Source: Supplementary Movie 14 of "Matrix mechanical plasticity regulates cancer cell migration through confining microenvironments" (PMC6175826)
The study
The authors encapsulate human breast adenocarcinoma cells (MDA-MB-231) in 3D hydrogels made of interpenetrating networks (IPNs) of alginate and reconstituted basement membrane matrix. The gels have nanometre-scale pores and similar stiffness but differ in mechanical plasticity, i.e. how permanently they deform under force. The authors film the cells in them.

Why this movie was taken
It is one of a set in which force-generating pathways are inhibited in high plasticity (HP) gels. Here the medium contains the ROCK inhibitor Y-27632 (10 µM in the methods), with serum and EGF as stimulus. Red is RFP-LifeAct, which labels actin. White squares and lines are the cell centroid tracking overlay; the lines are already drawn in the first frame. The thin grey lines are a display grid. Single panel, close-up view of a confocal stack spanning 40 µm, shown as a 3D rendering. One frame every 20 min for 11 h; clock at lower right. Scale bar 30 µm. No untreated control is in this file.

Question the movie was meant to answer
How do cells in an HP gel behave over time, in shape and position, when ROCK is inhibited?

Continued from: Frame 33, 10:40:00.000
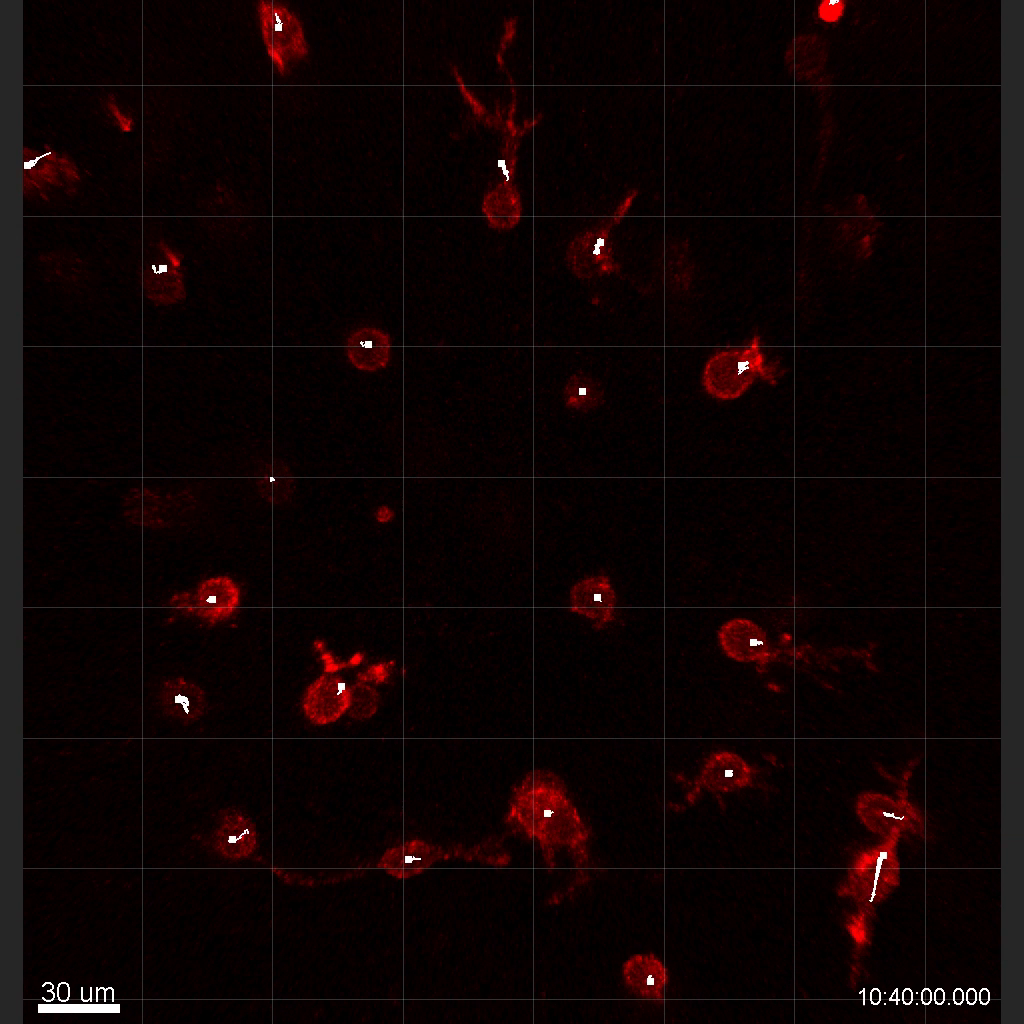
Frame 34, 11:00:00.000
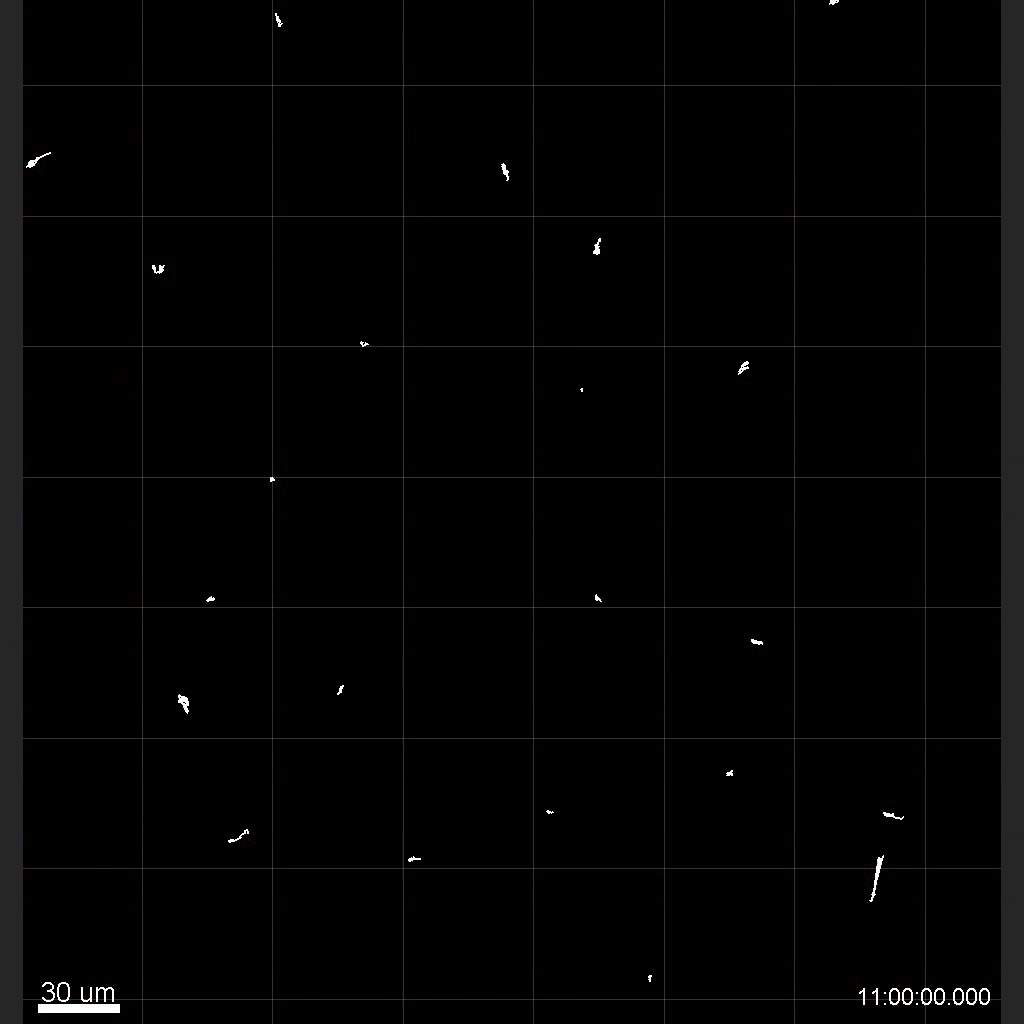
The cells' state at 11:00 cannot be read. LifeAct signal disappears from every cell at once, and the centroid squares vanish with it, which indicates an empty final time point rather than actin loss or death. The last biological evidence is therefore from 10:40, when cells still held cortical actin and protrusions.

The remaining tracks summarise the recording: over half span no more than about 5 µm, most others reach 5–9 µm, the left-edge cell's reaches about 11 µm as actin enters and leaves its process, and the longest, about 17 µm, is mainly the merging of two touching cells already noted. Even the modest tracks partly reflect actin redistribution: the forked cell's centroid lay about 15 µm from the middle of its round body, toward its process.

Under Y-27632, these cells thus extend, branch, withdraw and rebuild protrusions for over ten hours while their bodies stay nearly in place. In the study's vehicle-control film of the same gel type, tracks are longer, with a median near 12 µm over about 15 h, and one body follows its process for about 30 µm, although several others stay put. Protrusion without ROCK-supported contraction therefore probably fails to open a nucleus-sized path, but neither force nor matrix deformation is measured.

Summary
MDA-MB-231 cells in this plastic gel face pores far smaller than their bodies, so they probably need to open a path by force: actin polymerisation pushes, integrins grip, and actomyosin pulls the body and nucleus through. ROCK normally supports that contraction.

Under Y-27632, LifeAct shows that actin assembly continues. At 0:00 many cells have a round actin cortex and some already carry processes, one nearly 60 µm long with a side branch. By 1:40 several processes and that side branch have withdrawn; by 3:20 others reach roughly 25–40 µm, partly along earlier lines. The side branch re-forms from about 3:00 and is a clear fork by 5:00, and between 6:00 and 10:40 cells withdraw, redirect and rebuild processes. Even the long persistent process does not draw its body forward, so short protrusion lifetime cannot be the only limit. Weak pulling, or too narrow a passage for the nucleus, probably keeps bodies in place; in fibrosarcoma cells in collagen tracks, the authors inferred a pulling deficit in wide tracks and poor nuclear advance in narrow ones after ROCK inhibition (PMC9110550). The last readable state is 10:40; 11:00 is an empty time point.

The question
Under ROCK inhibition, cells in the HP gel keep changing their processes while most bodies stay round and nearly stationary. From 0:00 to 10:40 most bodies shift by about 2 µm and rarely more than 4 µm. Over half the tracks span no more than about 5 µm, and the longest, about 17 µm, comes from two touching cells being counted as one at 4:20–4:40 and again from 10:20. The movie answers the descriptive question clearly up to 10:40, for position in the image plane; depth is not resolved, and some cells brighten while others fade, as a slow depth shift would produce. The causal question needs the companion vehicle-control film, where the median track is near 12 µm over about 15 h and one body follows its process for about 30 µm, although several bodies stay put. That supports a role for ROCK, but these are single fields, and centroids in both follow actin as well as bodies.

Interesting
First, processes return to the same lines. The many-fingered cell's process shortens to 20–25 µm around 1:40, 3:40, 6:00 and 8:40 and each time returns to about 40 µm, and the left-edge cell once refills its process from the tip inward. Channels in the gel or surviving membrane threads could guide them; the tip-first return favours a thread there. I am fairly sure of the reuse, unsure of the cause; a membrane dye with fluorescent matrix or beads would separate these.

Second, several cells stay round and almost process-free at 0:00, 3:20, 6:20 and 9:40, while neighbours remain protrusive. This could reflect cell-cycle stage, integrin levels, Rac activity or local matrix. The difference is clear, though depth may hide thin processes. A cell-cycle or Rac reporter, integrin staining and local bead tracking could test it.

Third, the cell cut by the top edge extends its inner end by roughly 10 µm from 0:00 to 9:40, a possible exception to the immobility. Elongation, slow translocation or a change in depth would all fit; confidence is low. A wider field with a nuclear label would tell whether its nucleus advances.

